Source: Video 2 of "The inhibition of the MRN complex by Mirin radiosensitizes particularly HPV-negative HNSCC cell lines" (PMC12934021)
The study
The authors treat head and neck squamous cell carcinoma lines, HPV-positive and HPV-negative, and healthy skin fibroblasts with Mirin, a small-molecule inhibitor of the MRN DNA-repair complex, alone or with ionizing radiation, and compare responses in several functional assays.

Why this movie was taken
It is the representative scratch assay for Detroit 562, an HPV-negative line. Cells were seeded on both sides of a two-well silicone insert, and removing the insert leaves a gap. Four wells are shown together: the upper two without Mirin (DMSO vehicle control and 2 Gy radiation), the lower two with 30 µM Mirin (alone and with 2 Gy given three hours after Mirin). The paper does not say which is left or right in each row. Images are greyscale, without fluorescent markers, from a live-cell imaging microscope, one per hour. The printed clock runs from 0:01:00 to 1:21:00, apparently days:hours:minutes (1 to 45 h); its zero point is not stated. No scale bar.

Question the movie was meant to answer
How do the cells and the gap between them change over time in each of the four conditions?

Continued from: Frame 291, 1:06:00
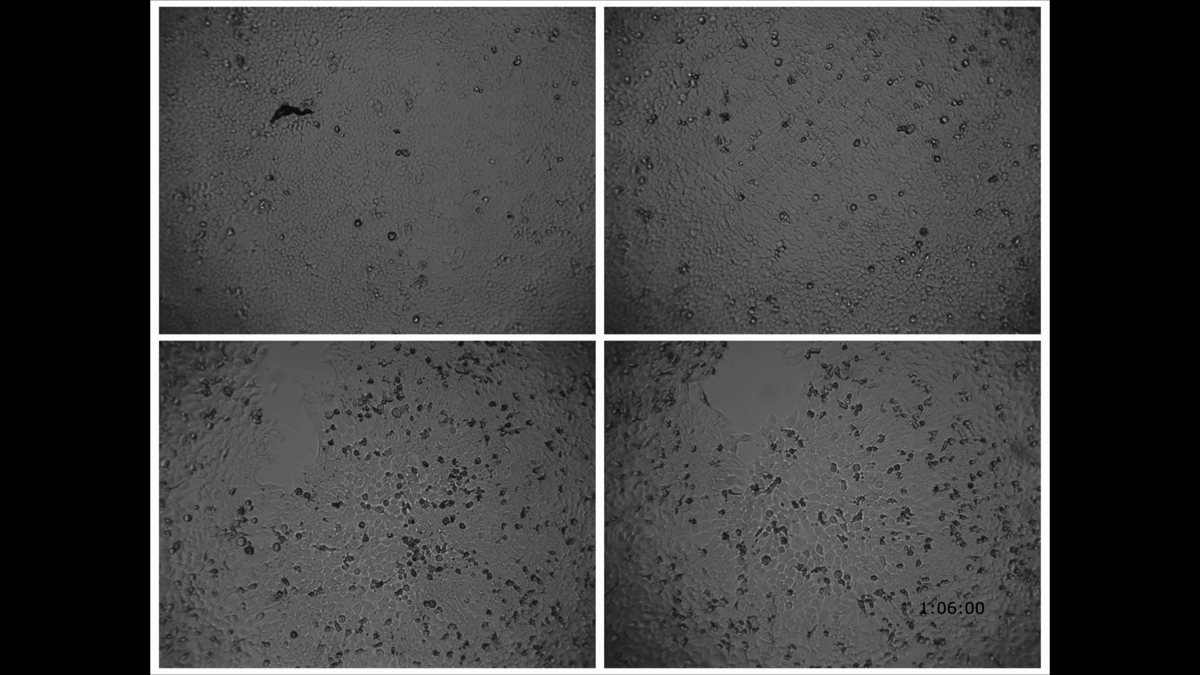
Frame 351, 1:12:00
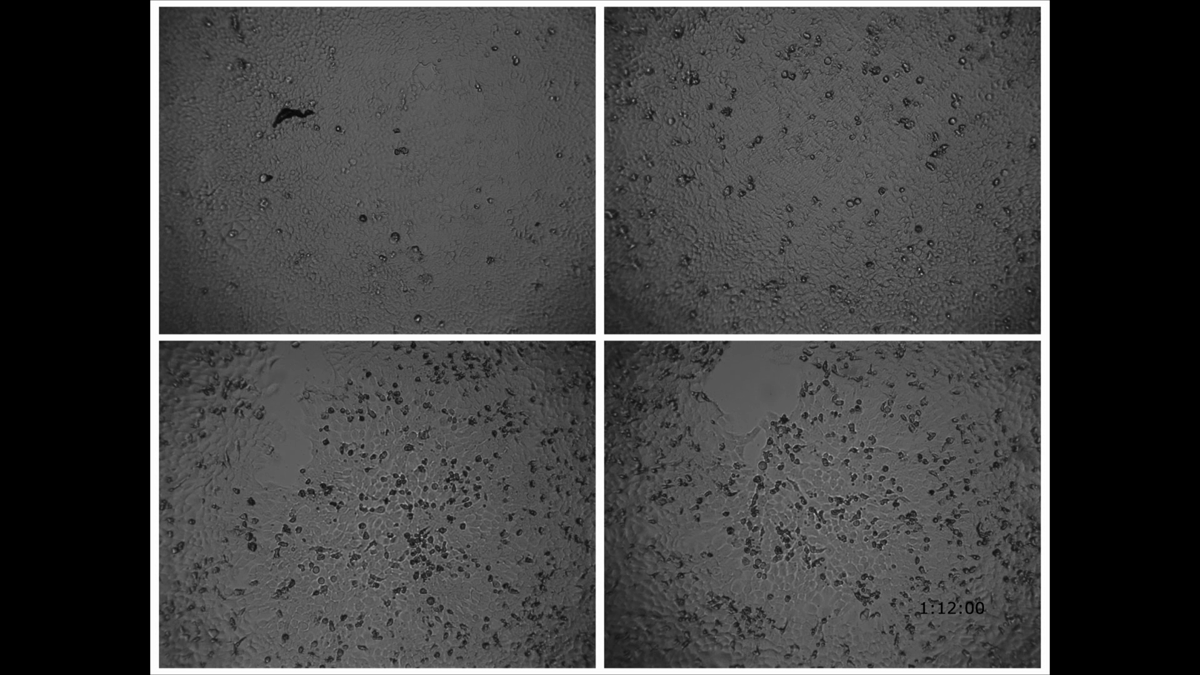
Surviving Mirin-treated cells have bridged the lower-right bay just above its base. The scouting cells on one margin and the edge cells opposite meet by about 1:10:00 to 1:11:00, forming a narrow, stretched strand. Below it, the old bottom of the bay remains as a small enclosed pocket of bare substrate, so this opening is leftover gap and no tear in the joined sheet. Crawling and spreading therefore continue locally even as death spreads. The bridge and the bay's concave edge look taut, probably because the cells pull on each other across unsupported space. Beside them, dark bodies gather into a curved row, probably carried by shifting cells beneath, though new deaths may add to them.

The lower-left gap narrows slowly as a thin front creeps into its middle, and the join below holds despite abundant dark, ragged bodies, so flat survivors still maintain most of that sheet.

The Mirin-free gaps stay closed. In the upper-left sheet, two smooth, sharply outlined patches, each many cells wide, become distinct. The lower one collapses between 1:11:00 and 1:12:00 into dark, contracted material, which suggests a giant, thinly spread cell rounding up, although a fluid-lifted blister collapsing could look similar. Upper-right round cells remain common.

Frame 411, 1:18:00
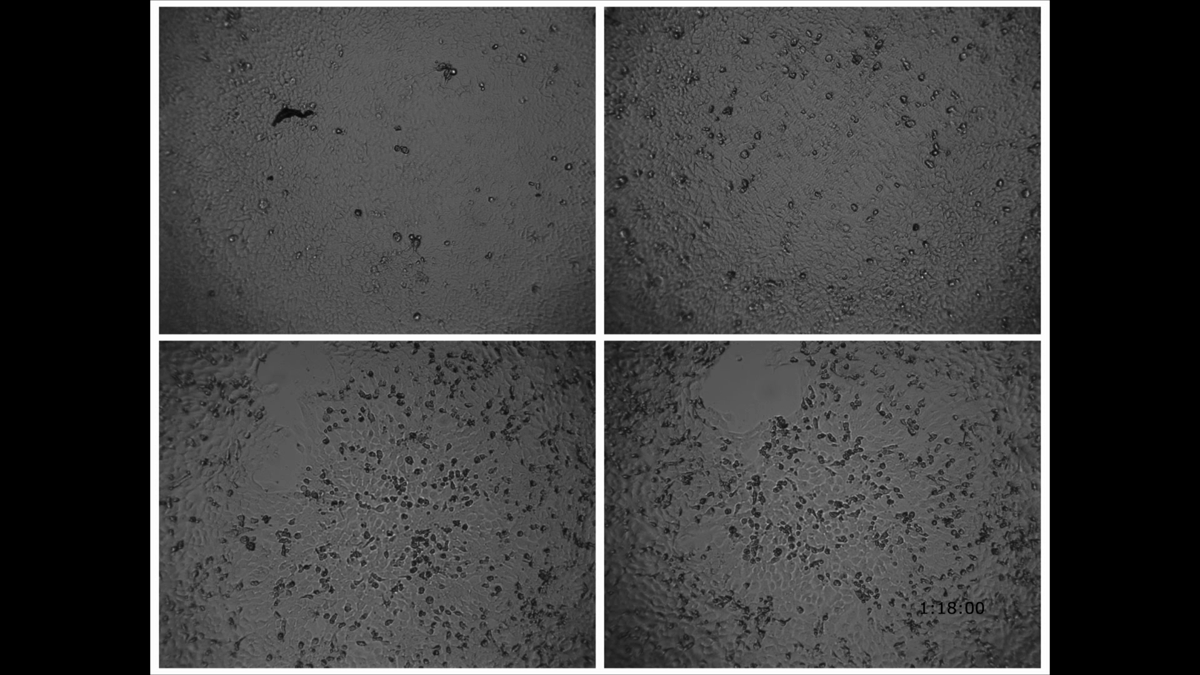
Survivors are still making thin connections across both Mirin gaps while death continues around them. In the lower-right well, the strand bridging the bay persists as a smooth, rounded rim, and the enclosed pocket beneath it shrinks to a narrow slit as neighbours spread into it. Such a rim fits tension shared along linked edge cells, perhaps through an actin cable. In the lower-left well, the thin front creeping through the middle of the gap reaches the opposite margin by about 1:18:00, dividing the remaining bare area in two.

These links cover little substrate, so neither gap closes. Dark, ragged bodies stay dense and mostly keep their places, with flat cells stretched between them: survivors can maintain and patch the sheet but hardly extend it.

In the upper-right sheet round cells become fewer near the centre, yet remain about as common overall. Many dark round bodies in both Mirin-free wells hold the same position for hours, which fits extruded or dead cells resting on the sheet better than dividing ones. In the upper-left well, the remaining smooth patch collapses by 1:15:00 into a dark, contracted clump with radiating strands, like a large, thin cell retracting and perhaps dying. Neighbours leave no hole, and that sheet remains closed.

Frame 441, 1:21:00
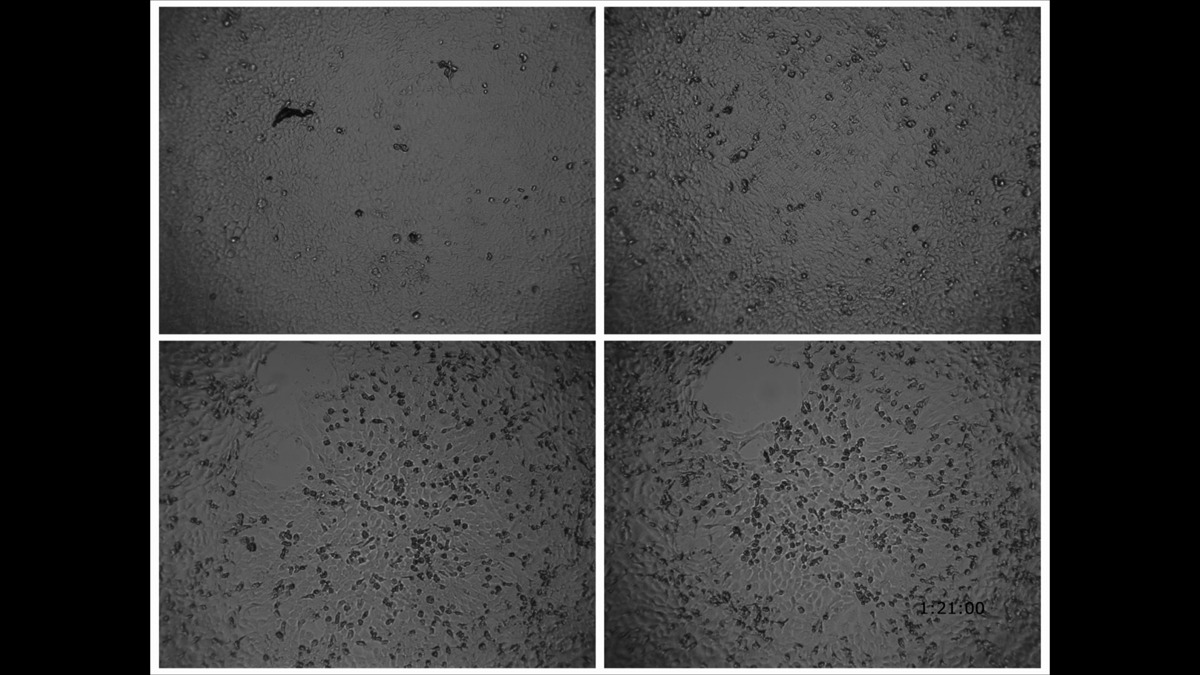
The Mirin-treated sheets end the recording unable to finish closure, with flat survivors holding much of the repaired area among dense, dark, ragged bodies. In the lower-right well, the bridge across the bay's base thins into fine strands, and the pocket below it, a narrow slit three hours earlier, widens again into a rounded opening. That patch is therefore still remodelling, probably under tension, though the join farther below holds. In the lower-left well, thin cells keep the new link across the middle of the gap, with bare substrate on both sides of it and no clear further advance.

Both Mirin-free sheets remain closed and cobblestone, with only small changes among their round cells. Across the movie, 2 Gy alone did not prevent closure, whereas both Mirin wells moved at first, accumulated round cells, then lost many to probable death. Failing cell survival and loss of traction best explain the stall, probably through unrepaired DNA damage, but direct effects on adhesion or motility remain possible. Without left-right labels, this movie cannot show whether radiation worsens Mirin's effect.

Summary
Detroit 562 sheets close a gap collectively: edge cells spread and crawl, and followers move with them, probably through junctions. At 1 h all four gaps are open. The narrowest, in a Mirin-free well, closes by 5 h; the other Mirin-free gap closes by 12 h. Both sheets then pack into fine cobblestone and stay closed to 45 h.

Mirin-treated sheets also migrate at first, so the drug does not immediately disable movement. From about 6 h many of their cells round up, perhaps delayed in mitosis, and round cells peak at about 11 to 12 h. Some appear to re-spread by 16 h, and the sheets join across the lower part of each gap between about 13 and 20 h. From 20 h dark, ragged, probably dying cells multiply. Closure nearly stalls by 30 h. Survivors still throw thin bridges across both remaining gaps, but bare substrate persists in both at 45 h. Unrepaired DNA damage with loss of traction-producing cells could explain this; direct drug effects on adhesion or motility could too.

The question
The movie answers partly. Both Mirin-free wells close (0:05:00 and 0:12:00), so 2 Gy alone does not prevent closure. Starting width does not explain the Mirin wells' failure, because the later-closing Mirin-free gap began at least as wide as theirs (0:01:00). Both Mirin wells advance, round up, join partly (0:13:00 to 0:20:00), then accumulate probable deaths without finishing (1:06:00, 1:21:00).

It cannot say whether 2 Gy slows closure or worsens Mirin's effect: left and right are unassigned, starting gaps differ, and there is one field per condition. Nor can it separate impaired migration from cell loss, or confirm mitosis or apoptosis.

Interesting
1. Mirin-treated cells round up in a broad wave (from about 6 h, peaking at 11 to 12 h), then partly thin out before most dark bodies appear. Mirin-free cells also round, many in pairs, but their numbers ease sooner. This could be delayed mitosis followed by division, slippage or death. In other cells, Mirin blocks the radiation-induced G2/M checkpoint [PMC3642328], and in BRCA2-deficient lines it raises break markers, G2/M content and apoptosis [PMC10341502]. Rounding is clear; its cause is moderately likely at best. Chromatin and cell-cycle reporters, imaged every few minutes with a caspase dye, would show each cell's fate.

2. Cells covering the joined area in the lower-right Mirin well are much larger than those in closed Mirin-free sheets. Spreading at low density, or polyploidy after slippage, could explain this. The size difference is clear, its cause uncertain. Measuring DNA content and cell area, with density-matched controls, would separate them.

3. Survivors bridge both Mirin gaps late. In the lower-right well, cells from opposite margins meet above the bay's base by about 1:11:00 and enclose a pocket, which narrows by 1:18:00 and rounds open again by 1:21:00. A smooth concave rim suggests tension along linked edge cells. The bridging is clear; the tension is a low-confidence inference from shape. Laser cutting of the bridge, with actin and E-cadherin imaging, could test it.

